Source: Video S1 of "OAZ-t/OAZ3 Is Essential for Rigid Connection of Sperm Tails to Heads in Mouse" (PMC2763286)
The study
OAZ-t (OAZ3) is an ornithine decarboxylase antizyme, a regulator of polyamine synthesis, expressed specifically in haploid male germ cells. The authors made OAZ-t-disrupted mice by gene targeting and examined spermatogenesis, sperm structure, sperm behaviour and fertility.

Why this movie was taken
It records live sperm from heterozygous (OAZ-t +/−) males, for comparison with a companion movie of homozygous mutant sperm. Sperm were collected from the cauda epididymis, placed in chamber slides in TYH medium and observed in real time by light microscopy after 5 h. Single panel, 320 by 240 pixels. No fluorescent marker is mentioned for this movie; the green tint is not explained and should not be read as a reporter. The file has 348 frames, of which about 115 are distinct, so many are repeats. Frame interval, magnification and scale are not given, and no clock or scale bar is visible. The genotype is assigned from the caption and file order, not from a label in the frames.

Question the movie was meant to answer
What do sperm from heterozygous males look like, and how do they move, after several hours in culture medium?

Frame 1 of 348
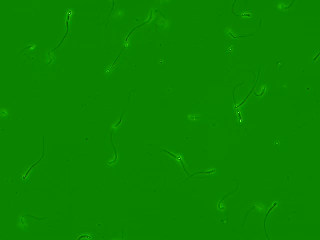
These are mature mouse sperm, cells reduced to a hooked head carrying the condensed genome, a midpiece wrapped in mitochondria, and a long principal piece. Dynein motors slide the axoneme's microtubules to bend the tail, and a coupling apparatus at the neck must hold head and tail together against that force. Bicarbonate, calcium and albumin in TYH normally promote capacitation, and in mouse sperm generally some cells shift to deep, asymmetric hyperactivated bending over the following hours.

The experiment asks whether sperm from males with one disrupted OAZ-t allele keep their structure and movement after 5 h. Antizyme restrains polyamine synthesis in haploid germ cells. Because spermatids share products through cytoplasmic bridges, even sperm inheriting the disrupted allele probably received some OAZ-t, making this a sensible control.

Many sperm here still appear intact, with a thicker, high-contrast head and front region continuing into a thin tail. Their flagella range from nearly straight to strongly curved, which fits different phases of beating, but a still cannot separate live bends from fixed shapes. Several cells cross or touch, perhaps by chance or adhesion. Others lie partly out of focus, so a missing head or tail cannot yet be read as breakage.

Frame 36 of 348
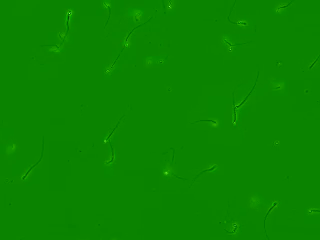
The flagella of many of these sperm are still beating, so dynein-driven sliding remains active after 5 h in medium. The central sperm bends its tail into a tight hook and then extends it almost straight, with its head still joined to the tail. Its neck is evidently withstanding these bends. Such a deep bend could belong to hyperactivated beating, but without a frame interval or a full beat cycle this is only a possibility.

The cells now separate into behaviours. Some sperm pass in and out of focus or leave the field, as expected of cells swimming and rolling in depth. The sperm near the lower left and lower right keep both shape and place, so they are probably stuck to the glass; quiescence and death remain possible. At the upper right, a kinked sperm and a hooked one also hold their shapes, yet both shift about a head length in the same direction, as loose specks do. Fluid flow probably carries them. In the touching cells left of the centre, one tail straightens and bends again while the upper head slides along its neighbour's tail, so that contact is loose or a crossing.

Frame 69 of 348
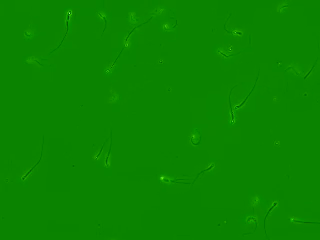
The sperm still beat vigorously, but beating and forward travel are uncoupled in some cells. The central sperm curls almost into a ring, opens, then curls again while its head turns and shifts less than a tail length. Repeated deep bends with little progress strengthen the case for hyperactivation, though partial sticking or swimming in depth could look similar. Near the right edge, another sperm advances head-first into view, so some cells still progress.

In the pair left of centre, the upper sperm slides past its neighbour until the two heads lie side by side with their tails still crossing. Its path runs parallel to the drift of the rigid kinked and hooked cells, so flow probably carries it along with any swimming. Below centre, one head stays nearly fixed while apparently two flagella swing beside it, probably two sperm joined at the head, unless blended exposures doubled one tail; mouse sperm attached in pairs at the head have been seen in other work (PMC4354980). Several cells keep their shape beside these active ones, so motility is mixed. No head visibly detaches.

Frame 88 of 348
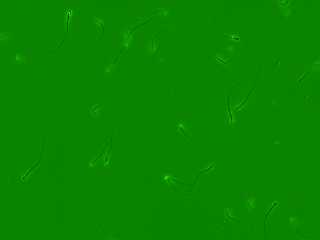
The central sperm keeps driving large bends, now with evident movement in depth. It uncurls while passing out of focus and back, curls again, then lies almost straight. Its head shifts only about a third of a tail length overall, partly against the direction in which the rigid cells drift, so this is its own swimming and firm sticking to the glass is less likely. Free, poorly progressive swimming, possibly hyperactivated, fits better, and its head stays attached.

Below it, the two flagella sharing one head position overlap, splay apart, then take different shapes, both curved but one bowed further out. The central cell's fast-moving tail appears single in the same images, which weakens the blending explanation. Two sperm joined at their heads remain most likely, though a split tail is possible.

At the lower right edge, another sperm swings its tail from straight to hooked while its head moves forward and back by about a head length, so it is turning more than travelling. Several neighbours hold their curves throughout, the kinked and hooked ones still sliding with the flow, so the loss or absence of beating is specific to individual cells.

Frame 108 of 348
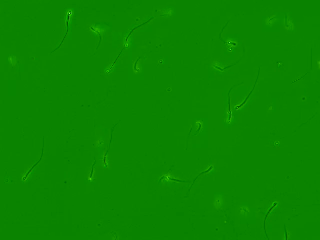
Several sperm now swim progressively, so forward thrust clearly survives 5 h in medium. Right of the chain of touching cells, one advances head-first by nearly its visible tail length. Another, left of centre, travels steadily toward the pair below. Both outpace the drifting rigid cells several-fold, and both alternate between curved, blurred and foreshortened views, as expected if bending waves carry them while they roll or change depth.

The central sperm instead turns. It hooks its flagellum, passes out of focus, then reappears with its tail on the opposite side and its head displaced by about half a visible tail length. That confirms it is not firmly stuck, and deep bends that redirect the cell fit hyperactivation without proving it.

At the shared head position, one flagellum sweeps to the far side while the other changes much less. Such independence favours two joined sperm over a split tail. In the lower-left pair, one cell flexes its front with its head nearly fixed, probably tethered, while the smaller-looking one keeps sliding roughly along the flow. Several neighbours hold their shape.

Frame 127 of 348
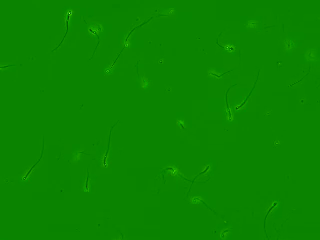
Swimming sperm are converting flagellar bending into travel at very different efficiencies. Below the joined pair, one cell rises into focus and advances head-first by over half its visible tail length, while its flagellum goes from nearly straight to strongly curved and partly back. The sperm right of the chain also keeps advancing after a deep hook, so bending need not prevent progress.

The central sperm curls its tail sharply again, then appears as a short segment, probably because it is tilted in depth. Its head moves only about half a tail length, still compatible with hyperactivation.

The smaller sperm of the lower-left pair clears its neighbour, but it goes little faster than an inert speck beside it and in the same direction, so flow accounts for most of this glide. The neighbour flexes with its head nearly fixed. The joined pair shifts only slightly, against the flow, as its flagella bend on opposite sides; their thrusts perhaps partly oppose. Several other sperm keep fixed curves, and no head visibly detaches.

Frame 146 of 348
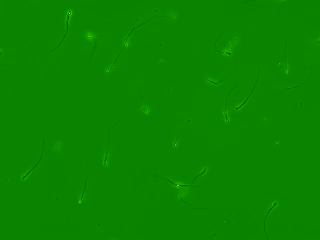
The joined pair is now carried along by its two flagella, moving about a third of a visible tail length. Both tails go on changing shape separately, curving, dimming out of focus, then ending almost in line on opposite sides of the shared head. Two motors pulling differently would give this slow, unsteady travel, although fluid drift may supply part of it. The sperm that rose from below now swims in under the pair, and its blurred head lies against them by the end.

The sperm right of the chain advances steadily head-first again. At the upper right, one sperm swims diagonally until it overlaps the hooked cell, and whether they touch or pass at different depths is unclear. The central sperm still curls and tilts, with its head moving about half a tail length.

The lower-left neighbour repeatedly bends its front region and straightens with its head nearly fixed, which supports tethering of a live cell, while the smaller sperm is carried on along the flow. Several others, including the upper-left sperm, hold their shapes. Heads and tails stay joined wherever both can be followed.

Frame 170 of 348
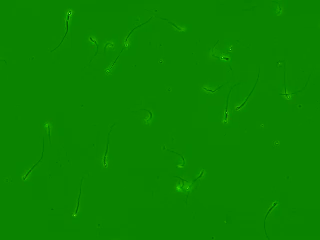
Flagellar thrust still carries several sperm past one another without lasting attachment. At the right edge, one swims head-first about two-thirds of its visible tail length and reaches the curved neighbour, now overlapping it. Upper left, what looked like one blurred cell resolves into two sperm that move apart, so that overlap was a crossing or loose contact.

The central sperm, now above the joined pair, hooks, tilts through focus and nears the pair with its head in front. Such deep bending therefore does not prevent net movement.

The pair keeps reshaping its flagella but gains almost no ground, so its earlier travel was not sustained; opposed thrust, tangling or contact with the glass could explain this. A second bright spot now lies beside the shared head. It most simply belongs to the blurred sperm that swam in from below, so the pair need not be coming apart.

At the upper end of the chain, one head swings down while its tail end stays by the neighbouring tail, suggesting adhesion there or simple overlap. Other sperm flex around nearly fixed heads or remain still, and no head visibly detaches.

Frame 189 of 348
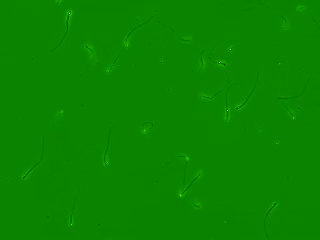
Independent flagellar thrust is now pulling the crowded cluster apart. The sperm that had swum in from below carries its bright head away past the oblique cell, its own tail bending behind it, so it was only passing. The shared bright head of the joined pair stays behind and ends with two strands fanning from it, one upward and one along the oblique cell, so the pair reading survives. The central sperm hovers just above, hooks its flagellum, then turns back upward; at least four sperm were mingling here.

At the right edge, the swimmer passes its curved neighbour and emerges beyond it, so that overlap left no lasting adhesion. The sperm that advanced from right of the chain, now near the centre, tilts through focus and curls almost into a ring, its head moving about a third of a tail length. A progressive cell can thus switch to deep bending with little travel, which fits hyperactivation. At the chain's upper end, one head moves in depth while its tail end stays beside the neighbour, still favouring attachment there. The upper-left and lower-right sperm remain fixed, so motility stays mixed, and no head visibly detaches from its tail.

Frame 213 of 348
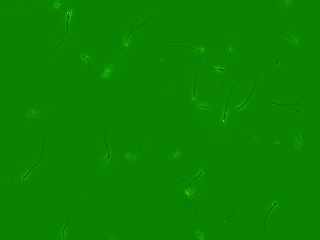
Flagellar beating continues to redistribute the sperm, and contact with neighbours still does not hold most of them. At the chain's upper end, the outer sperm swings out of focus, straightens and swims head-first, drawing its tail end clear of the neighbouring tail. That contact was therefore a reversible attachment or only an overlap.

The sperm leaving the lower cluster travels to the lower edge. The central sperm swims up and away from it, then turns and bends nearby. The joined pair stays mingled with the oblique cell, its two strands repeatedly changing angle about one bright head, sometimes at right angles and sometimes on opposite sides. Loose sticking to the oblique cell is possible.

The sperm that came from the chain uncurls, curls into a ring again, then tilts out of focus, moving its head about two-thirds of a tail length. Recurrent deep bending with modest displacement still fits hyperactivation, unproven without beat timing.

Right of centre, a sperm alternates between hooked and straight while advancing toward its kinked neighbour. The upper-left and lower-right sperm remain fixed, and no head visibly detaches.

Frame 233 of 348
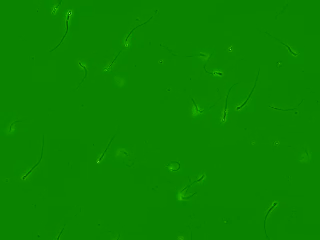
Dynein-driven beating continues, but its mechanical result still differs from cell to cell. At the left edge, one sperm drives steadily head-first by about a visible tail length, so progressive swimming persists. The central sperm, now below centre, arcs its flagellum, extends it, then curls almost into a ring while its head shifts only about half a tail length; this again resembles hyperactivation, but beat timing is still missing.

Right of centre, the advancing sperm reaches its kinked neighbour's front end. Its flagellum changes angle while its head stays beside that cell, suggesting a temporary obstruction or loose adhesion, though overlap at different depths could look the same. In the lower cluster, the bright head shared by two flagella moves to and fro as one flagellum hooks and the other extends past the oblique cell, which itself moves little. Separate bending again fits two joined sperm.

The upper-left and lower-right sperm still hold fixed curves. No head visibly separates from its tail, even in the strongly bending cells that can be followed, consistent with sound neck coupling.

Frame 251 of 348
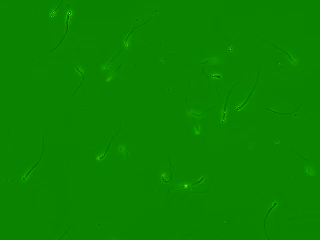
Recurrent bending now frees the sperm right of centre from its kinked neighbour. It swings through an arc, dims as it tilts in depth, then reappears as a short segment just beyond, most likely the same cell. The kinked cell keeps its shape and shifts only slightly, along the drift, so it was neither pulled nor held by the swimmer. Their contact was a temporary obstruction or an overlap, not lasting adhesion.

Below centre, the ring-shaped sperm opens into a hook and coils its front region again, leaving the rear tail extended. Its head moves only a fraction of a tail length. A coil that opens and re-forms is active bending and not a permanently coiled tail; hyperactivation remains plausible, but unproven.

The left-edge swimmer has left the field, and another sperm rises into focus beside the chain's lower head, changing from bent to nearly straight. In the lower cluster, the bright head of the joined pair now lies over the oblique cell's tail, so they remain mingled. The upper-left and lower-right sperm stay fixed, and no head visibly detaches.

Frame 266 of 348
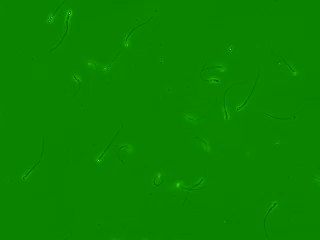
Flagellar beating keeps reshuffling the lower cluster while one member stays anchored. The bright head swings down away from the oblique cell, then back, and carries two flagella throughout: one hooks back beside the head while the other reaches across the oblique cell, whose own tail extends separately below. That tail sweeps to a new angle while its head hardly moves, so the oblique cell is probably tethered by the head; whether it beats or is dragged by the crossing flagella is unclear. The contact point changes throughout, which favours tangling or overlap over fixed adhesion.

The sperm freed from the kinked cell continues head-first by nearly half a visible tail length, confirming that separation. The kinked cell keeps its sharp bend, perhaps a structural angle. Beside the chain, another sperm swims past the lower head without being held.

The ring-shaped sperm passes out of focus, then re-forms a tight coil almost in place. Beside the lower-left cell, a sperm sharpens into focus and bends into a broad hook, also with little travel; both fit hyperactivation, still unproven. No head visibly detaches.

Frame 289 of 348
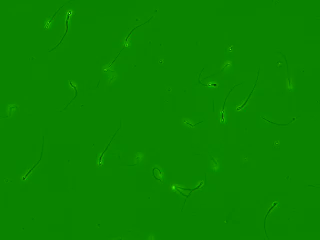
Dynein-driven bending keeps reversing in cells that travel little. The ring-shaped sperm uncoils through a hook into a nearly straight form with its tail trailing, then coils again, its head shifting only a fraction of a tail length. Repeated full reversal shows a flexible axoneme and a neck that withstands the load; hyperactivation still fits.

In the lower cluster, the joined pair's bright head swings down clear of the oblique cell, then returns. Its two flagella now spread as a fork toward the anchored cell, as they did before, while that cell's own tail runs on below. Two sperm joined at the head still explain this best.

Progressive cells persist. One crosses the chain's lower head and emerges on the other side, unheld. The sperm freed from the kinked cell dims, then reappears about half a visible tail length onward. At the upper right, another hooks its flagellum, straightens and turns. Several neighbours hold their shapes, and no head visibly detaches.

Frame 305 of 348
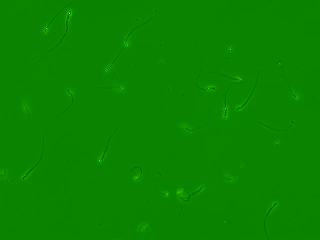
Dynein-driven bending is now turning several cells as well as propelling them. The sperm beside the chain swims away from the lower head, tilts out of focus, then reappears at a steep angle to its first path. Near the hooked cell, another turns from a sharp bend to nearly straight and advances head-first by about half its visible tail length, while the right-edge cell hooks at the head and straightens again with little travel.

The ring-shaped sperm opens into a hook and coils again. A second sperm, the one that had bent beside the lower-left cell, approaches it, and by the end one is ringed and the other extended beside the lower cluster. They may have passed each other or exchanged shapes, so I cannot assign the final ring to one cell.

In that cluster, the pair's two flagella swing from the fork to opposite sides of the bright head, almost in line, then back to the same side, one straight and one bent. Flagella that reverse separately about a shared head cannot be a fixed fork or a split tail moving as one, so joined heads are favoured. Several neighbours hold their shapes, and no head visibly detaches.

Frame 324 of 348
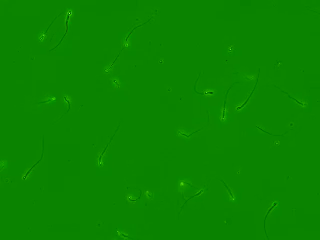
Independent beating keeps reshaping the joined pair in the lower cluster. Its two flagella spread wide, one running from the bright head to the anchored cell and the other looping back beneath it. The bright head then swings upward and blurs; one strand still reaches toward the anchored head and a fainter one drops to the anchored cell's tail, which extends freely below. The looping flagellum crosses that tail, so tangling with the anchored cell may be what keeps the pair here.

To its left, the ringed sperm uncoils and the second bends beside it. Both tilt through focus and end as one hook and one foreshortened cell, so neither coil is permanent, though identities remain uncertain.

At the left, a sperm rises into focus and advances head-first to its curved neighbour, against the sideways drift, so this is real swimming. The swimmer beside the chain turns back beneath the lower head. The lower-right cell stays fixed, the kinked cell slides on with its shape unchanged, and no head visibly detaches.

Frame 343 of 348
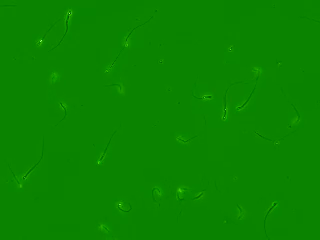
The beating sperm are still turning and escaping brief contacts as the movie nears its end. The left-hand sperm that had reached its curved neighbour tilts out of focus and moves off, so that contact did not hold it. Near the lower-left cell, another sperm rises from the edge and arrives head-first beside its neighbour's head. At the right, a nearly straight swimmer dims, then swings to a steep angle and bends.

The two sperm left of the lower cluster uncoil through focus and end apart, one ringed and the other hooked. Deep bending therefore belongs to both cells, whichever made the earlier rings. The joined pair's bright head again sweeps down and back beside the anchored cell, ending with one flagellum curled below it and the other pointing across, so they remain mingled.

The kinked and lower-right sperm still hold their shapes, but only the lower-right one holds its place; the kinked cell drifts. With no visible head detachment, these heterozygous sperm combine preserved head–tail coupling with mixed motility; hyperactivation is likely in some, but unproven without beat timing.

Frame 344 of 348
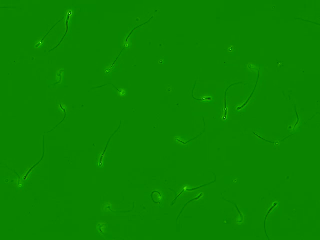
Dynein-driven bending reverses almost completely between these consecutive frames. The ringed sperm left of the lower cluster unrolls into a long, shallow curve, while its hooked neighbour closes into a ring. Rigid cells drift about as far here as between other recorded pictures, so this is an ordinary recording step. The beat is therefore fast relative to the steps, and missing phases limit any judgement of hyperactivation.

In the lower cluster, the anchored cell now lies clear of the bright head with its own continuous tail. The bright head still carries two strands on opposite sides, both thicker beside it, as midpieces would be. The anchored cell's tail cannot be the second strand, so two sperm joined at the head remain the best reading. A single folded sperm is unlikely, since both strands have at times been seen as long as most of an ordinary sperm's visible length.

Right of the cluster, a blurred sperm comes into focus with its tail extended, probably by tilting. The lower-right cell stays fixed, the kinked cell has drifted slightly, and no head visibly detaches.

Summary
These mouse sperm use dynein-driven sliding in the axoneme to bend their flagella, and the neck transmits that force to the head. At frame 1 most cells are whole, with head and tail continuous. From frame 36 many are beating. By frame 108 several advance head-first, while others curl and uncurl with little travel. The central sperm does this from frame 36 onward as it works its way to the lower cluster. A second sperm first swims in from right of the chain (88–146), then coils repeatedly (161–344). Most contacts between cells are brief.

Two things run through the whole movie. First, a gentle flow carries a kinked sperm, a hooked one and several curved ones steadily in one direction with their shapes nearly unchanged, the kinked cell by over two visible sperm lengths. Inert specks move the same way while stuck cells and stuck debris do not, so these sperm are most likely immotile and adrift. Flow also explains most of the slow glide of the sperm that leaves the lower-left pair (50–209). The fastest swimmers go several times faster than the drift, or against it. The upper-left, lower-left, lower-right and chain sperm hold their places, so they are probably stuck to the glass. Second, one bright head in the lower cluster carries two flagella from frame 1 to frame 344; a third sperm only passed through it (132–189). Times are frame numbers only, and only about 70 pictures are truly new.

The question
The movie answers this partly. After 5 h, heterozygous sperm are mostly intact, and their motility is mixed: some swim forward, some bend deeply with little progress, some flex around a nearly fixed head, and some are rigid and either stuck or drifting. Frames 1, 108, 213, 289 and 344 show intact cells. Frames 108, 127 and 305 show progression, and frames 233–247, 289, 343 and 344 show reversible coiling. No head visibly detaches, even during strong bending, which fits sound neck coupling. Blur hides some heads and tails, so rare breakage cannot be excluded. Percent motility, true speed and hyperactivation cannot be measured without timing and scale. The authors' caption for the companion movie says null sperm separate easily into heads and flagella, and that the headless sperm swim. Its contrast differs, and I did not count headless cells in it. If so, the gene would matter for the head–tail joint more than for the beat; elsewhere, OAZ3 knockout males are reported infertile with abnormal sperm (PMC6300296).

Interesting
1. The kinked cell keeps a sharp bend about a quarter of the way along its visible length (frames 1–344), near where midpiece meets principal piece. Loss or misplacement of the annulus there gives bent or hairpin tails in other mouse mutants (PMC11648301); osmotic swelling or handling could also bend it. I am fairly sure the shape is fixed, and unsure of its cause. Electron microscopy, osmolality tests and wild-type littermates would help.

2. Two flagella beat separately about one bright head (clear at 88, 127, 223, 261, 291 and 344). Mouse sperm attached in pairs at the head are known from other work (PMC4354980), so joining is my leading guess, with moderate confidence; a two-tailed cell is possible and a folded single sperm unlikely. It stays near one place although flow would carry it off, perhaps because it is tangled with the anchored cell or stuck. DNA staining with a midpiece marker and fast imaging would test this.

3. Active and rigid sperm coexist. Cell age, energy supply, capacitation state or handling could explain this. Uneven OAZ-t sharing between spermatids is possible but speculative. The mixture is clear, its cause unknown. Viability and ATP assays, genotyping of sorted motile and immotile sperm, and wild-type controls would test it.

